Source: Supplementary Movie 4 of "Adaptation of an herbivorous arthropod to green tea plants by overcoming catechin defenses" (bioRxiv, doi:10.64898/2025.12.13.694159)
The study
The authors compare a tea-farm population of the Kanzawa spider mite (Tetranychus kanzawai), a population of the same species from an apple orchard (called non-adapted to tea), and the two-spotted spider mite (T. urticae). They test how each responds to catechins, defensive compounds of tea leaves.

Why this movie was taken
It is the negative control of a contact assay. One newly molted adult female of the non-adapted population, reared on kidney bean, walks on a 9.0 × 9.0 mm glass plate. The whole side is coated with solvent only: 0.1% brilliant blue FCF and 0.1% Tween 20 in methanol. In test movies, one half carries catechins or the repellent fenpropathrin. Filmed through a stereomicroscope for 10 min at 29.97 fps, shown at 32× speed. A Python program tracks the mite; the drawn line is its path. The paper does not explain the dark blue patches in the two upper corners or the green outline around the mite. No clock or scale bar is visible in the supplied frames.

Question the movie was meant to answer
How does a mite from this population move over, and divide its time between, the parts of a plate without test compound?

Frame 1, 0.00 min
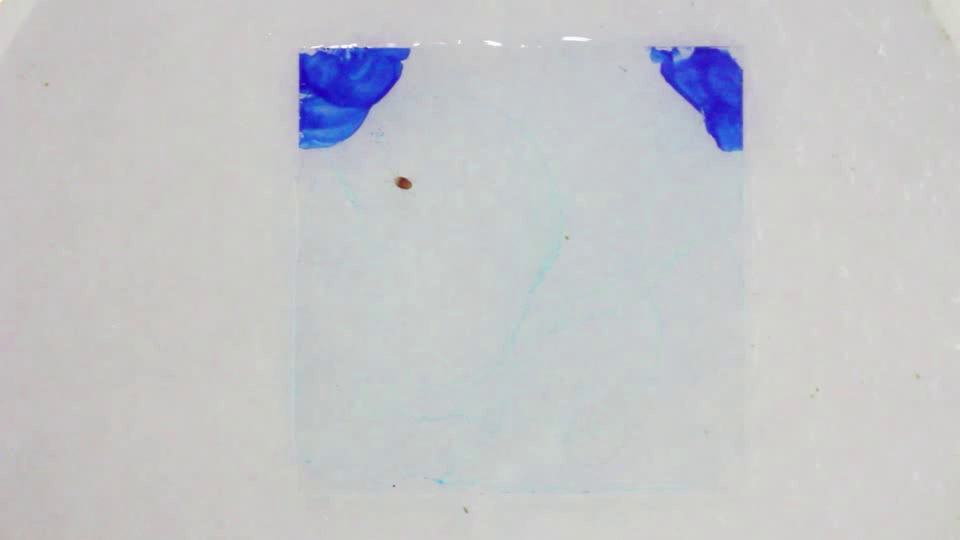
The system is a single adult female Kanzawa spider mite deciding where to walk on a surface that offers no food. Spider mites have simple eyes and poor image vision, so they judge a surface largely by touch and taste. They carry nerve-rich, pored setae on palps and legs that resemble chemosensory hairs (PMC9409760); these probably sample the substrate as she walks, and the nervous system turns that input into going on, pausing or turning away. On a leaf, this helps a female choose where to settle, pierce cells with her stylets and lay eggs.

Here the glass should carry only dye and Tween 20 once the methanol has evaporated, so the control asks how she moves when no catechin or fenpropathrin is present. Any uneven use of the plate would have to come from her own walking pattern, the edges, light, or the coating itself. The faint dye streaks show that the coating did not dry uniformly. Two heavily dyed corners recur on the study's other plates, including ones with a visible coating boundary, where there is one in each half; they are therefore probably plate marks rather than part of a treatment.

At the start she is on the lightly coated glass, inside the plate and just below one dyed corner. Her compact, dark body spans roughly 0.4 mm judged against the 9 mm plate, fitting an adult female. Her paler end, from which legs reach out, is probably the front. No track has been drawn yet, so her walking and preference are still unknown.

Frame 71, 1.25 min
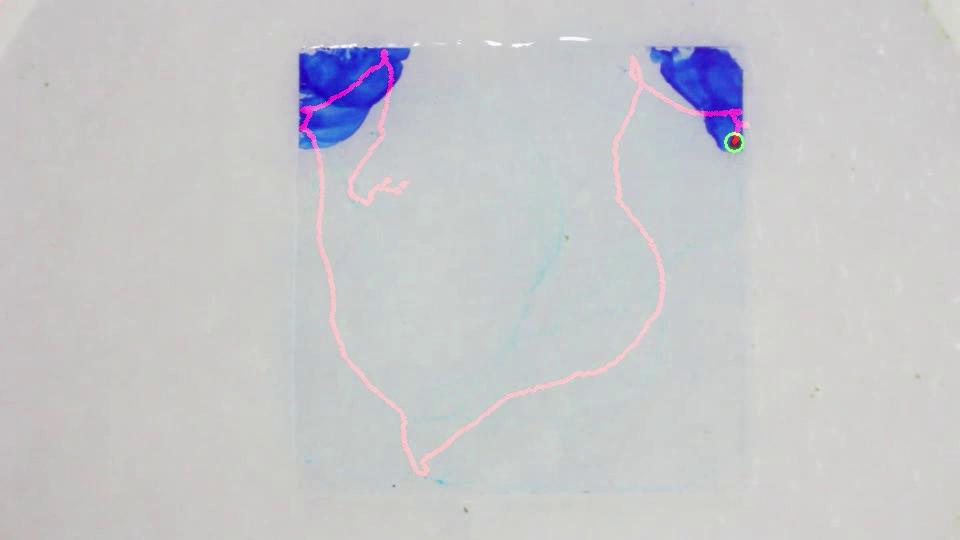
The mite is exploring widely: after some short local turns she settles into sustained walking and within about 75 s passes through one dyed corner, down one flank, nearly to the opposite edge, and back up into the other dyed corner. Followed closely, she averages roughly 0.2 mm/s at first and 0.55–0.6 mm/s across the open glass. Fast, fairly straight runs fit a search for food or a way off bare glass, probably because no leaf cue tells her to stop.

She turns sharply within about 0.5 mm of the plate margins, probably because her front legs detect the edge, although the movie cannot resolve this contact. She enters both dyed corners and spends about 10 s in each, so heavy dye does not block her entry. She moves more slowly there, staying almost in place for about 6 s at the second corner's margin, but both corners also lie at edges, so dye and edge effects cannot be separated. Her path looks different over the dye only because the drawn line lets the dye show through; it does not mean that the corners are scored separately. One circuit is too little to show preference.

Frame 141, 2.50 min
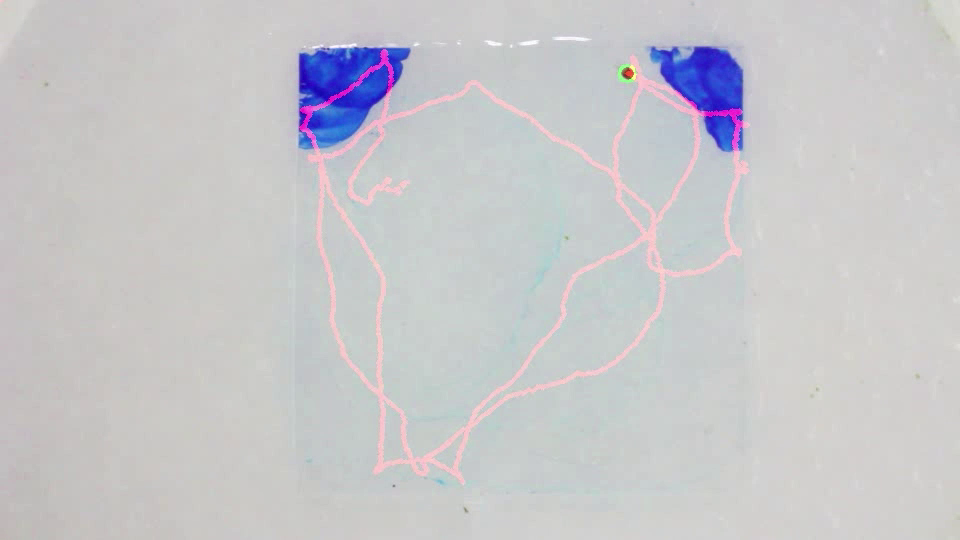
The mite continues to range over both halves instead of settling, as expected if the solvent coating offers neither a reason to stop nor a barrier. After a short turn at the margin she leaves the dyed corner slowly (about 0.25 mm/s), then holds roughly 0.45–0.5 mm/s. She crosses to the other flank, runs down to the opposite edge and returns diagonally, passing within about 1 mm of the plate's centre.

Most sharp turns are still within 0.5 mm of the margins, but one nearly right-angled turn is about 1.8 mm inside, far beyond her front legs' reach, so edge contact cannot explain every turn. She skirts one dyed corner and turns back at the border of the other. This hints that thick dye may deflect her, but she entered both earlier and two encounters prove little.

Parts of her route lie close to her earlier path. *T. urticae* lays silk as it walks and can follow silk trails (PMC3077419), but no silk is visible here and the plate's shape could channel her similarly.

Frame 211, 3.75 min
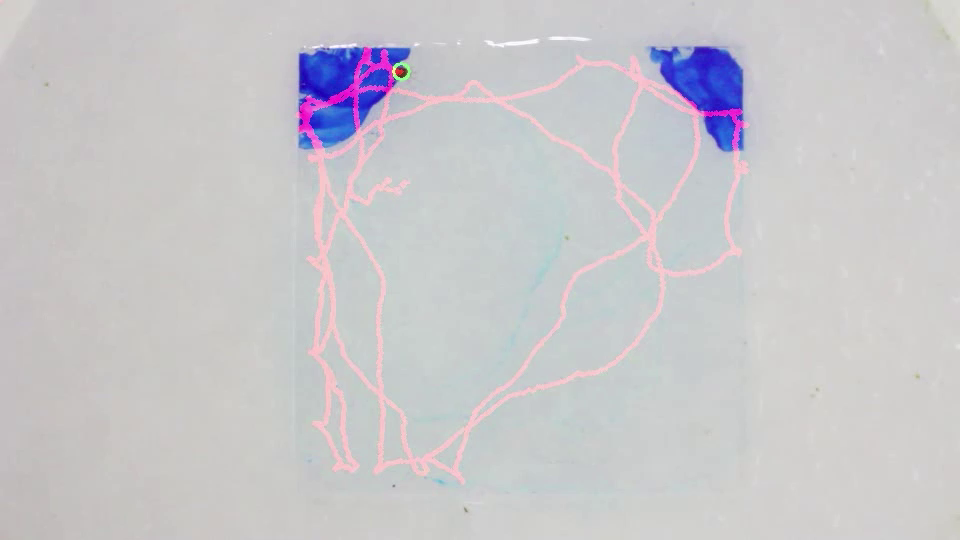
The mite switches from crossing the plate to working along one flank, so even without a test compound she can use the plate unevenly: she spends about 90% of this interval in that half. She first crosses from beside one dyed corner directly into the other at about 0.5 mm/s, then nearly stops, staying within about 0.25 mm for some 9 s where the dye meets the plate's margin. She next walks down the flank, turns near the opposite edge and climbs back at about 0.3 mm/s, repeatedly swerving within a few tenths of a millimetre of the margin. Her front legs probably keep meeting the edge and steering her back onto the glass.

She re-enters the same dyed corner and is now at its border, having spent about 24 s on its dye in all. These two entries weaken the earlier hint that thick dye deflects her; her slowing there may reflect the dye, the edge or both. Her overlapping flank routes fit edge-following, though unseen silk remains possible. For the assay, a short one-sided bout like this need not mean chemical avoidance.

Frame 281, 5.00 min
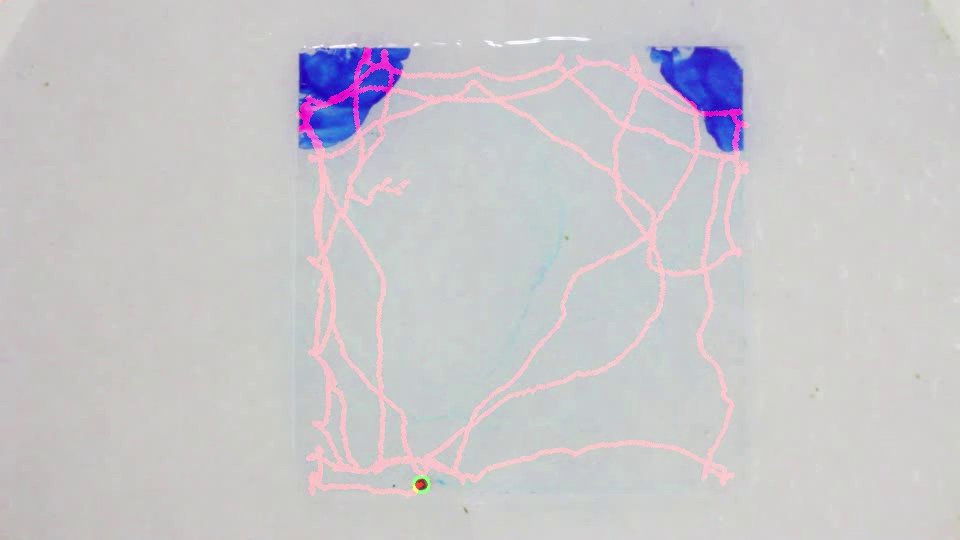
The mite returns to using both halves, but mainly as a tour of the perimeter: for about 94% of this interval she is within 1 mm of an edge. She leaves the dyed corner, runs beside the adjacent edge, cuts inward and passes just below the second dyed patch without clearly entering it. She then descends the previously little-used flank, follows the opposite side to its far corner and doubles back. The one-sided bout was therefore temporary.

She makes most straight runs at about 0.45–0.5 mm/s, but slows to about 0.2 mm/s where she makes short back-and-forth turns in the two lower corners, with near-halts of some 6 s in each. These corners lack heavy dye, so edges alone can probably produce slow, local searching. This favours an edge effect in the dyed corners too, though it does not rule out a dye effect.

Her only visit near the plate's centre so far was the earlier diagonal run. Parts of her route swing about 1 mm inside the edge, so she is not in constant edge contact; remembered heading or unseen silk may contribute.

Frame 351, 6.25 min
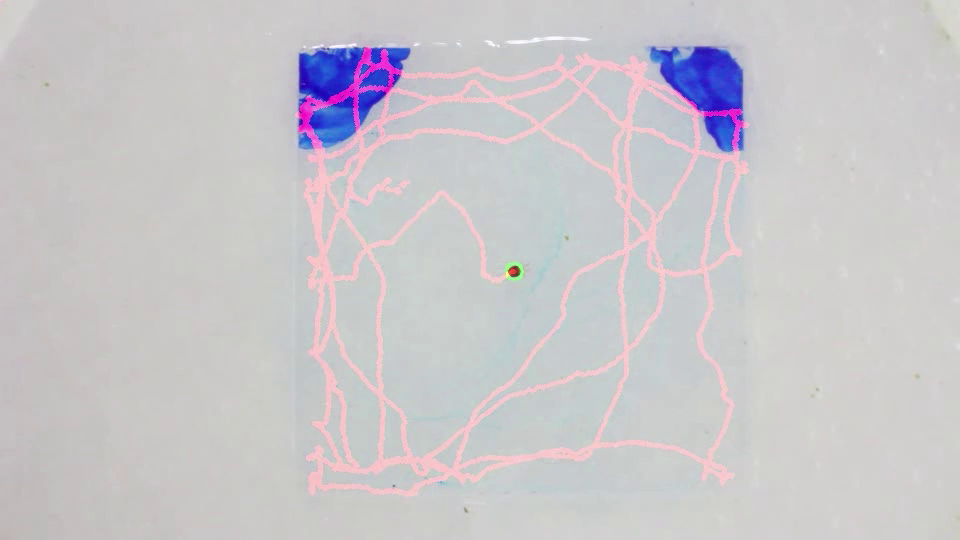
The mite breaks from her perimeter tour and walks into the plate's centre, confirming that she can readily cross open coated glass. She first runs along the lower side and then up the opposite half at about 0.6 mm/s, among her fastest travel so far, keeping more than 2 mm inside the flank on the way up. She turns repeatedly beside one dyed corner and crosses to the other flank more slowly, at 0.35–0.4 mm/s.

Below the second dyed corner she nearly stops near the margin, staying within about 0.25 mm for some 10 s on lightly coated glass. She then speeds up again and zigzags inward at about 0.4 mm/s. Two sharp turns there lie about 3 and 4 mm from any edge, so they were probably generated by her own search pattern or by a local surface cue.

She reaches both dyed corners' surroundings but enters neither. With her earlier entries, this could be mild reluctance or chance. Part of her ascent runs close to an older path, which is compatible with unseen silk but no proof of it.

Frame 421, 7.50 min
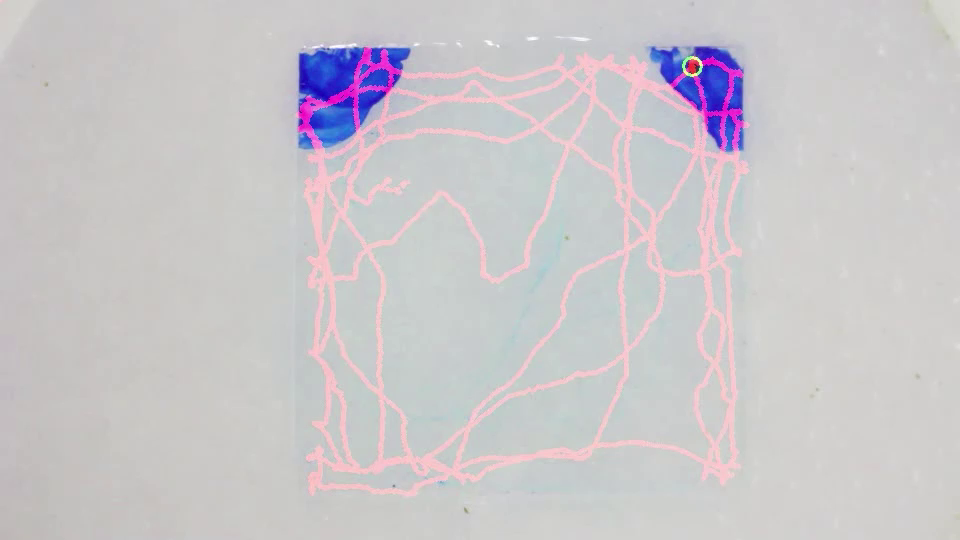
The mite leaves the centre and begins a second one-sided bout, in the half opposite the earlier one: she spends almost this whole interval there, so her bias seems to shift between sides rather than reflect a fixed preference.

She first walks to the margin between the two dyed corners at about 0.4 mm/s and turns repeatedly there. She then crosses the adjacent dyed corner and descends the flank at 0.2–0.3 mm/s, with a near-halt of about 6 s midway. She turns back in the undyed lower corner and runs most of the plate's length at about 0.5 mm/s, straight into the same dyed corner. This fast re-entry, with no slowing until she nears the far margin, weakens the earlier suggestion of mild reluctance. It also suggests that heavy dye does not necessarily slow her.

Again she turns back in a corner without heavy dye, supporting control by edges. Her descent crosses and separates from an older path by up to about 0.5 mm, so she is not closely tracing it, although looser silk guidance remains possible.

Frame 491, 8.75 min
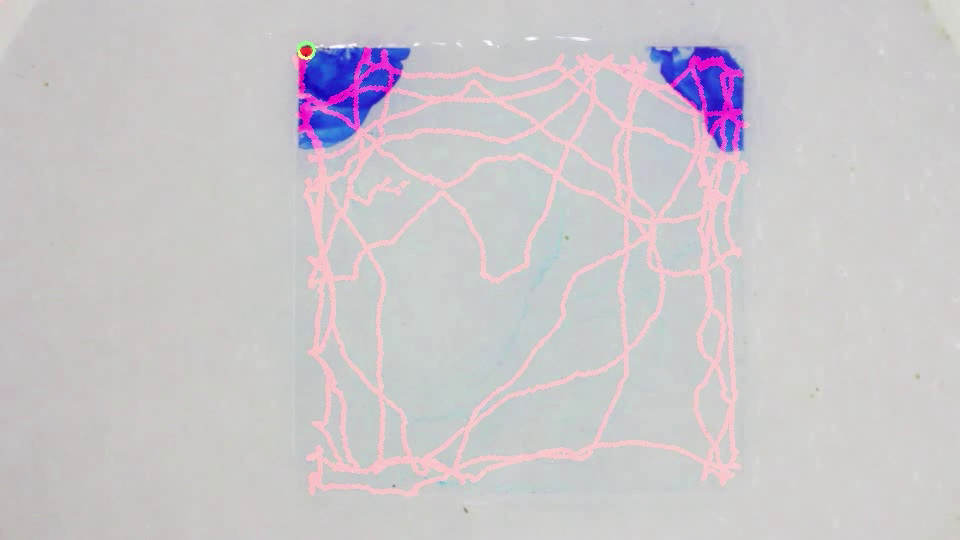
The mite becomes markedly less active: her mean pace falls to about 0.2 mm/s, from 0.35–0.45 mm/s before, because she repeatedly halts as she moves from one flank to the opposite dyed corner. With no test compound present, such stops must come from her own state or from local cues, not from catechin or repellent.

She leaves the dyed corner she had re-entered, then for about 17 s makes almost no headway on lightly coated glass just outside it, about 0.7–0.8 mm from the margin. Stopping therefore does not require standing on heavy dye, and perhaps not edge contact either. She then crosses the plate's upper interior at about 0.45 mm/s and halts again for about 8 s, some 2.7 mm from any edge and close to where an older path bends. From there she goes on with only a modest change of heading and without following that path. Unseen silk, a local surface cue or chance could explain this stop.

She walks on at about 0.25–0.3 mm/s directly into the other dyed corner, further weakening the idea that heavy dye repels her. Inside it she follows the margin to the corner's tip and has stayed there for about 8 s. Dye and margin again coincide there.

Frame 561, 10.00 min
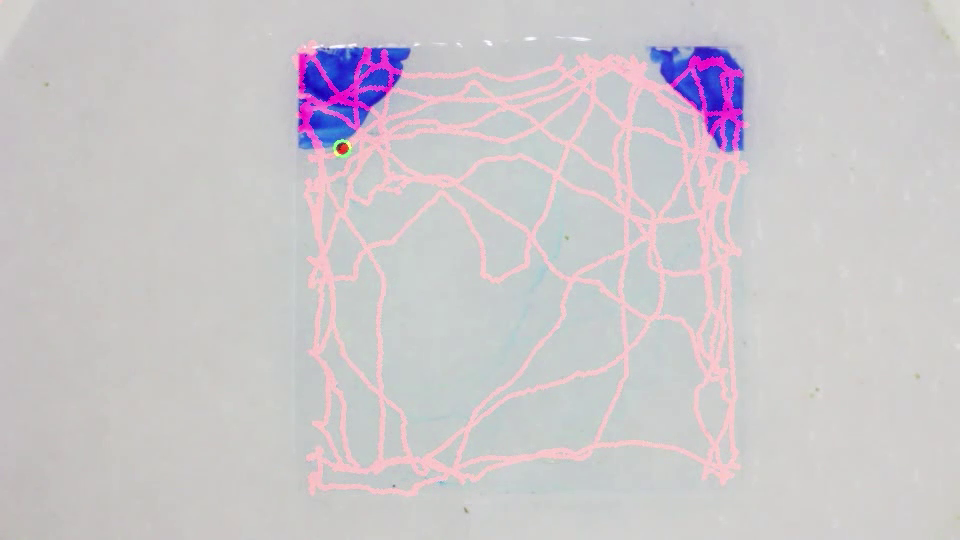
After ten minutes the mite is still exploring, so solvent-coated glass makes her pause but not settle, and does not confine her to one part of the plate. She stays at the dyed corner's tip for a further 6 s or so, then walks through the dye onto light coating at about 0.3 mm/s. There she stands almost still for about 15 s, roughly 0.35 mm from her starting place and beside her first small turns; a local cue such as unseen silk, rest or chance could explain this.

She then speeds up, crosses close to the centre at about 0.5 mm/s and turns back about 0.4 mm from the opposite edge. She climbs that flank and, after reaching the margin between the dyed corners, returns across it at about 0.5 mm/s to the border of the corner she left. She passes the second dyed patch without entering it.

Overall, her time is split almost evenly between the two flanking halves (about 52% and 48%), but about 69% of it is spent in the half with the dyed corners and 65% within 1 mm of an edge, a zone covering about 40% of the plate. Edges, light or dye may contribute. One mite's uneven path therefore does not by itself show chemical avoidance; test plates need comparison with many controls.

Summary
The mite seems to run a simple search programme: she walks, samples the surface (probably with the pored setae spider mites carry on palps and legs, PMC9409760), pauses, and turns when edges, local cues or internal drive demand it. With no leaf cue to hold her, she kept returning to walking. By 2.50 min she had made short turns near her start, then ranged over both halves and entered both dyed corners. Between 2.50 and 3.75 min she worked mainly along one flank, and by 5.00 min she had toured the perimeter. She walked into the centre by 6.25 min, then worked the opposite flank until about 8 min, including a fast run into the dyed corner there. She returned to the first dyed corner by 8.75 min, then crossed the centre once more and was back at that corner's border at 10.00 min. Straight runs reached about 0.45–0.65 mm/s. Near-halts lasted 5–10 s until about 7.6 min; four later ones lasted about 17, 8, 15 and 15 s, so she became less active between about 7.6 and 9.3 min. She never settled for good, and her last run, at about 0.5 mm/s, was as fast as earlier ones.

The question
Largely answered for this mite. She moved over nearly the whole plate, with bouts shifting between flanks, and spent about 52% of the ten minutes in one flanking half and 48% in the other. Within 75 s blocks, however, her share of one half ranged from 1% to 90%. Along the other axis her time was uneven: about 69% in the half with the dyed corners, and 65% within 1 mm of an edge, a zone covering about 40% of the plate. She entered both dyed corners, for about 80 s in total, so heavy dye is no barrier. Her slowness there is mostly an edge matter: she was also slow in the undyed corners, and once ran into the dye at 0.5 mm/s.

By contrast, on three of the study's plates that show a coating boundary down the middle (Supplementary Movies 5, 6 and 9), the mite spent 98–100% of its time in one half, against 48:52 on another uniformly coated plate (Movie 1). The treatments and mite populations in those movies were not identified here, so this shows only how different the patterns can be. One control mite cannot establish how the population behaves or set the range expected by chance.

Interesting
1. She often turns near margins, yet also sharply about 3 and 4 mm inside (by 6.25 min). Edge contact probably explains many turns, while internally generated turns or local cues explain others; confidence is moderate. The mite in Movie 1 kept within 1 mm of an edge for about 91% of its time, so edge use is strong but varies between mites. High-magnification filming of the front legs on square, round and much larger plates would separate these causes.

2. Her paths converge beside the second dyed corner, and she halted for about 15 s within 0.4 mm of her starting place (9.0–9.3 min). *T. urticae* lays silk as it walks, and silk both guides and retains it (PMC3077419), so she may be responding to her own silk, although dye, light or plate shape could produce the same hubs; confidence is low. Staining or imaging silk, rotating the plate or light, and testing fresh mites on used versus cleaned glass would help. Dye-free plates would test the corners.

3. She uses one half for a minute or more, then switches, and the mite in Movie 1 does the same. Such persistence could make a short control look biased; I am fairly confident of the bouts on these two plates, not that they are general. Residence times from many control mites, analysed for autocorrelation, would show how long an assay must run.

